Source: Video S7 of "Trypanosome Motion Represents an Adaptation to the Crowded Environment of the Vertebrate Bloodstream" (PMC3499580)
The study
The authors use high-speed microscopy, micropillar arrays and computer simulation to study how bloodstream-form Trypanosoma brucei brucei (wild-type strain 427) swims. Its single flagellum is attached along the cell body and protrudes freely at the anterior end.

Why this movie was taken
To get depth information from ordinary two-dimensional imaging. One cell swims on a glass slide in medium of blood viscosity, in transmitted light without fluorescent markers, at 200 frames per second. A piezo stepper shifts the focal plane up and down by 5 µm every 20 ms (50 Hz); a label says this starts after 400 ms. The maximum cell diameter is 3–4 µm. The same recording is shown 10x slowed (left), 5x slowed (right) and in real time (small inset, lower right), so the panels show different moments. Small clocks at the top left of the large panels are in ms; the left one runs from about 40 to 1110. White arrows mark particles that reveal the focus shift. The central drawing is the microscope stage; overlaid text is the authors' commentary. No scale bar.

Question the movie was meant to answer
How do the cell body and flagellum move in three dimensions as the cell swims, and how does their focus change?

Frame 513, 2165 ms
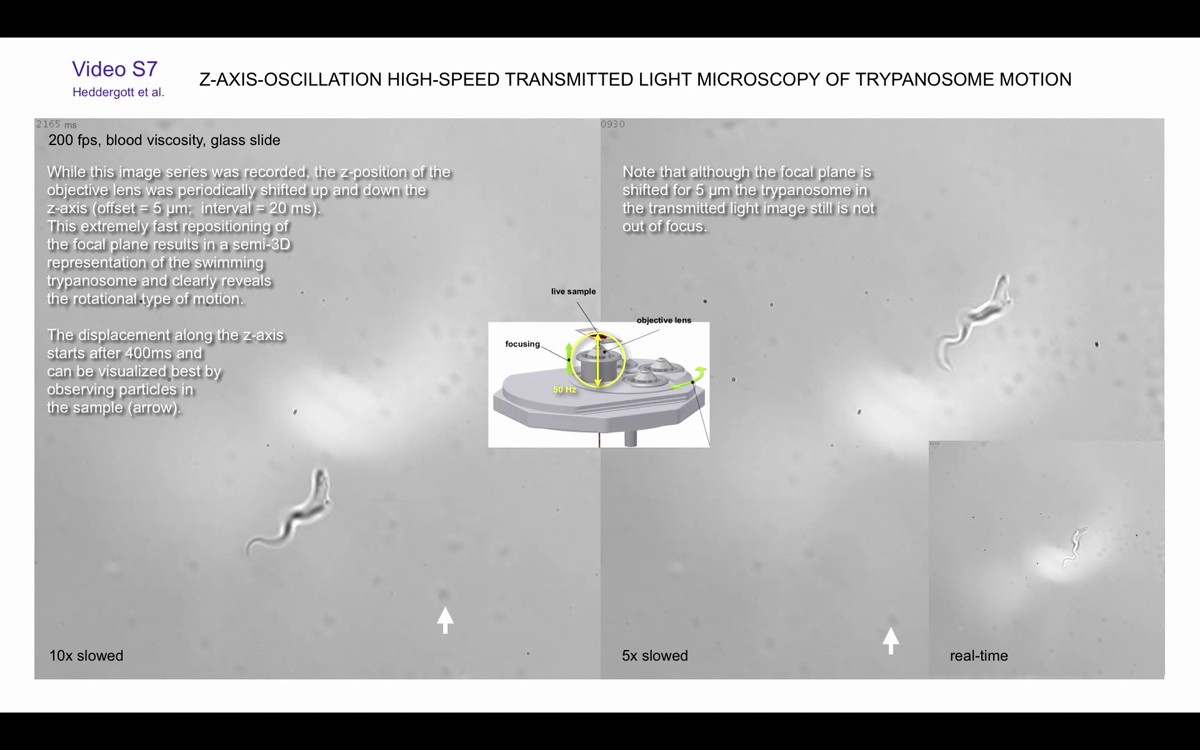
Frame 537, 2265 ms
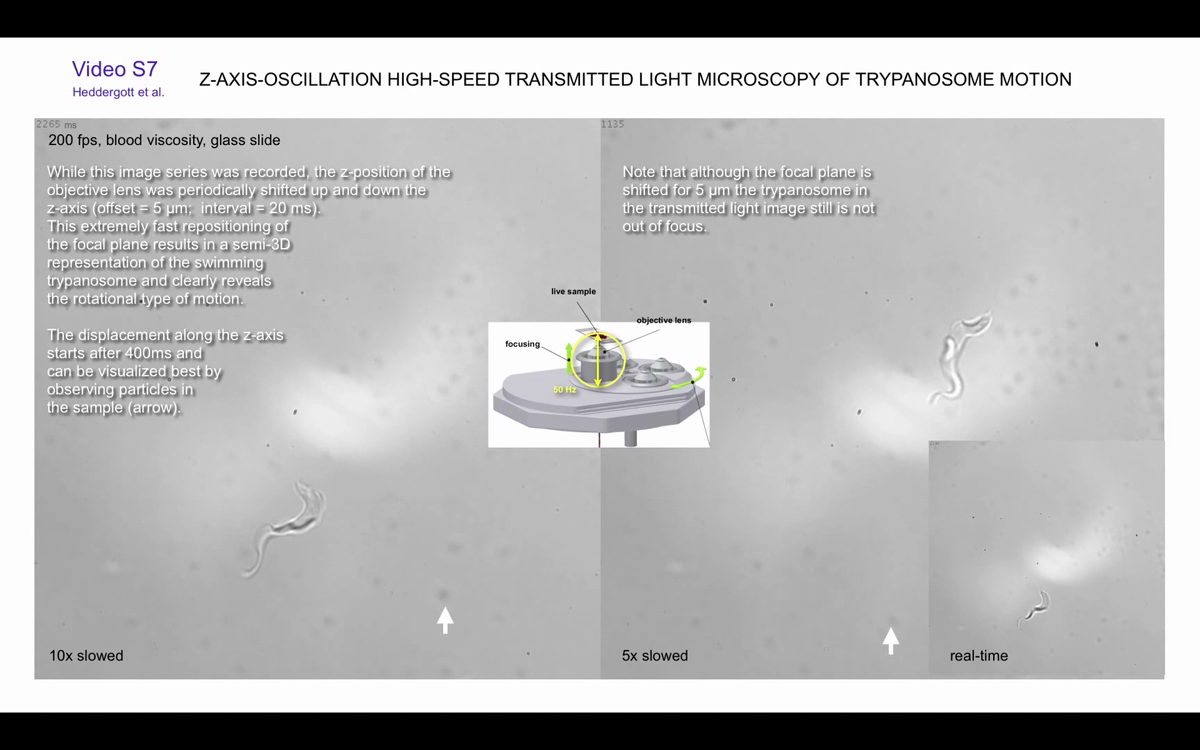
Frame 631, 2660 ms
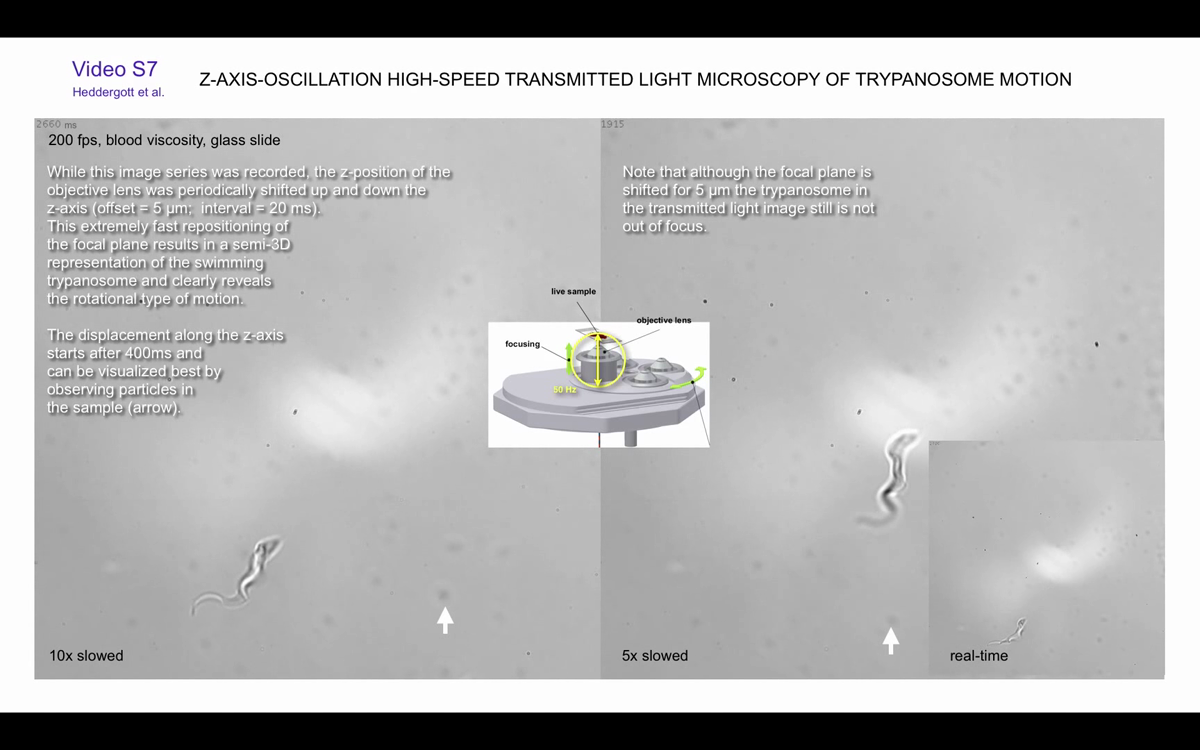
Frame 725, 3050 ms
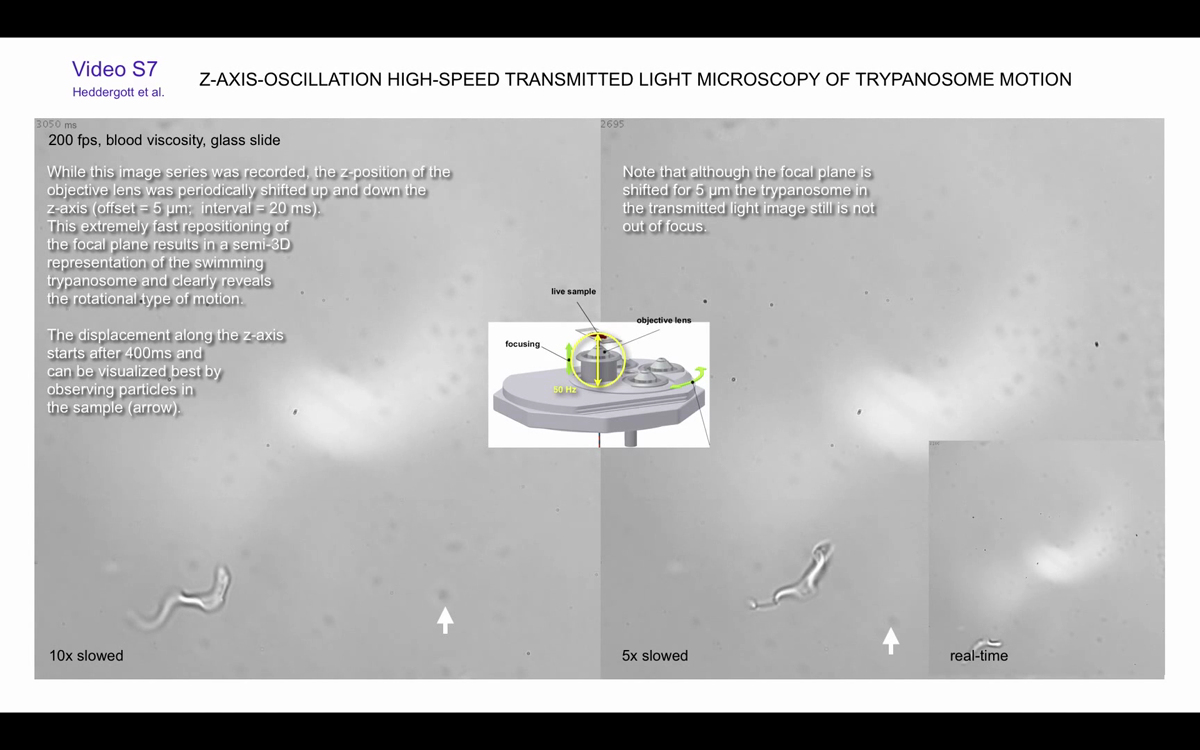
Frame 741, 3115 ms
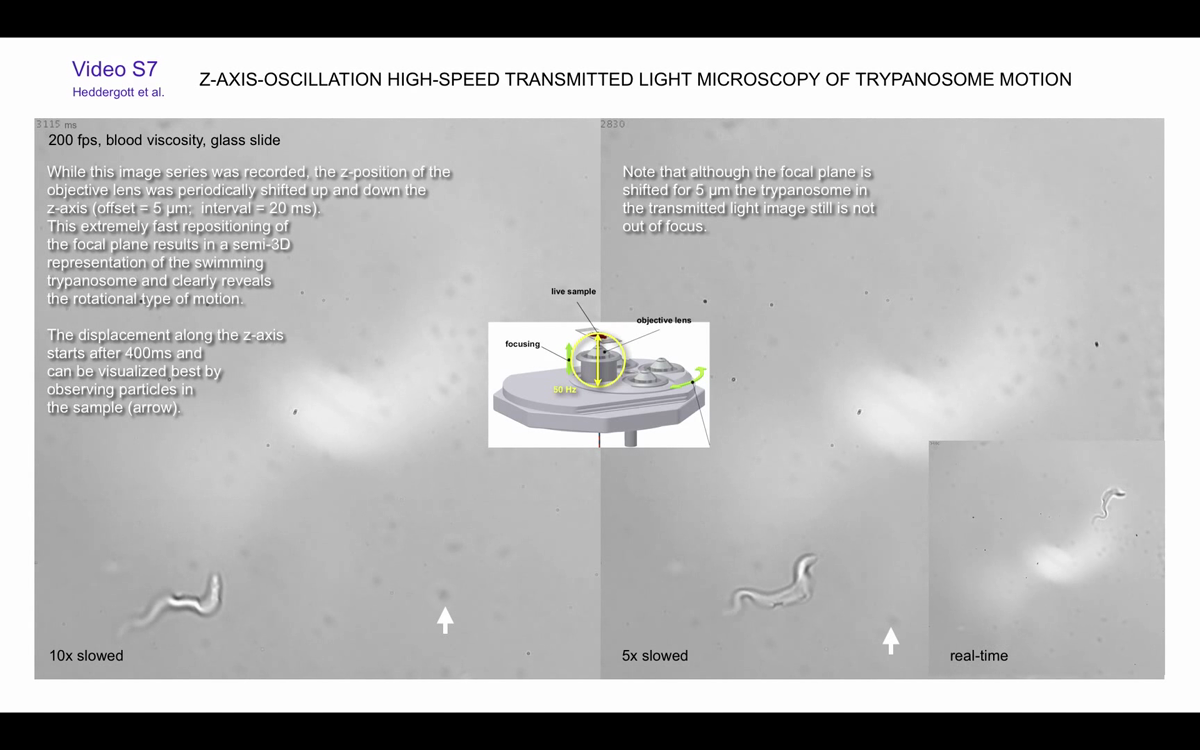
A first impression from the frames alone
Course turns while the roll lingers in the J pose: possible passive steering by an uneven roll. Seen: between roughly 1700 and 2500 ms the cell travels steeply, but from about 2660 to 3115 ms its path becomes much shallower, toward the side the front points to in the J. In the same interval the J lasts more than 400 ms, against about 200 ms near 735-940 ms. Shorter stretches hint at the same link: the path looks shallow during the J near 1355-1525 ms and steep as the arch begins before 1700 ms. Known: a bent swimmer goes straight on average only if it rolls evenly enough to cancel its sideways push. Inference: when the roll slows in one pose, that pose's sideways push is no longer cancelled and the course bends. This would let a trypanosome change direction without tumbling or reversing its wave. Earlier notes list the long J and the gentle curving separately. Positions were judged by eye from the contact sheets, and a helical path alone also zigzags once per turn.

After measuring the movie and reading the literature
Trypanosome curves while rolling almost evenly
One sleeping-sickness parasite gradually bent its course by about 30 degrees without a visible reversal of its beat, and the timing of its flagellar beat plane suggests it was still rolling nearly evenly when the turn began, so a lopsided roll is unlikely to be the main cause; the cause itself is not known.

A bloodstream trypanosome rolls as it swims, so its curved body alternately looks like a J and an arch. The first reader saw the course become shallow while the J lingered and proposed that an uneven roll leaves the sideways push uncancelled.

The observation holds in this one cell. I tracked it in both panels; the 5x panel supplies the ending. Chords over whole turns, which cancel the zigzag, give headings of 50, 57, 58, 62, 57, 47 and 31 degrees. The turn begins near 2000 ms. The last two J phases last 449 and 499 ms, with a 249 ms arch between them.

The decisive tests, in three dimensions and in many cells, cannot be run here. The direct correlation of course with roll unevenness is too weak to decide. What speaks against the proposal is size and timing. The free flagellum beats roughly in a plane that rolls with the cell, so the projected beat shrinks when that plane is edge-on. Eight half-turns timed this way last 341, 349, 274, 382, 316, 366, 365 and 447 ms. While the course was already changing, both halves of one turn took 365–366 ms, and an earlier, more uneven turn brought no bend toward the J side. Unevenness of the measured size should give at most about 6 degrees per turn, against about 20 seen. In the proposal's favour, the last half-turn did slow by about 30% and could add a few degrees.

A different feature goes with the turn: bend averaged over a full roll shifts from about zero to 11–14 degrees (r about -0.95, three to four independent turns). Even roll plus that offset predicts the J's time share (0.63 against 0.64–0.67). The bias may simply be the body following its own curved path. After about 2800 ms the front leaves focus, suggesting tilt, but too late to start the turn.

Beat reversal was not seen: 0 of 89 windows, by a measure that found 32 of 32 artificial 75 ms reversals. The signal weakens to 0.73 after 3071 ms, where the front is blurred. One further cell, in Video S10, shows the same sign of relation, though its roll clock is irregular.

The paper plots smoothly curved long tracks in Fig 1D but, in what I read, does not relate course to roll and explains course changes by beat reversal. The proposed mechanism is described in mouse sperm, and the link between roll and straightness in trypanosomes. What remains is one measured turn; its cause is untested.

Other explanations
1. Uneven roll steers (the reader's idea): cannot explain the start of the turn; may contribute about 4 deg in the last half-turn. About 15% as main cause, since the clock is coarse and this is one cell. 2. Beat reversal, the paper's stated route to course change: 0 of 89 windows of 133 ms (10x pass, 40–3115 ms) show a base-to-tip majority, lowest tip-to-base fraction 0.75. The same measure finds an artificially reversed stretch of 75 ms or 150 ms in 32 of 32 trials each. In 5x windows of about 300 ms the fraction stays above 0.5 to 3354 ms, but falls to 0.82, 0.81 and 0.73 at the end, when the front is blurred; a weak reversal there is not excluded. Under 5%, since the turn had already happened. 3. Roll and swimming slow together: at low Reynolds number a uniform slowdown does not change path shape (established physics), and the J's share of path length also rises, 0.40 to 0.63. 4. Tracking or focus-shift artefact: two separately rendered passes agree; 20 ms focus steps cannot give a drift over a second. About 3%. 5. Once-per-turn zigzag mistaken for a turn: excluded by full-turn chords. 6. Surface hydrodynamics, slow shape change or out-of-plane tilt: all fit the favoured reading and cannot be told apart.

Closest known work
Nearest opened: PMC4354980, mouse sperm: regular rolling averages out an asymmetric beat, non-rolling cells circle, sparse rolling abruptly changes the path. This is the proposed mechanism, in another cell. PMC5308837 (opened): T. brucei procyclic forms; chiral shape causes roll, faster roll goes with straighter paths, curvature without roll gives circles; a comparison between cells, not course against roll phase within a track. PMC12136433 (opened): bloodstream-form simulation; roll rate from the beating-plane angle, similar to the roll clock here; no turning in the passages read. Abstract openings only: PMC3116898 (straighter trypanosomes more directional), PMC8387022, PMC11809349 (rolling straightens sperm), PMC4752354. What is left as new: one within-track measurement of course, bend and roll clock together.

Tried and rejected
Yaw model with heading as the integral of bend: R2 0.69 for the body centroid but only 0.30 for the whole-cell centroid; fitted before 2400 ms it predicted late body heading only roughly and failed (wrong sign) for the whole cell; only its gain was used. Body brightness as a depth signal: confounded by the bright background. S4B tracking failed. S10C roll clock too irregular. Roll-clock correlation too weak to decide. Clock-phase against even-roll fits do not separate the two readings: R2 differs by at most 0.05 per turn.

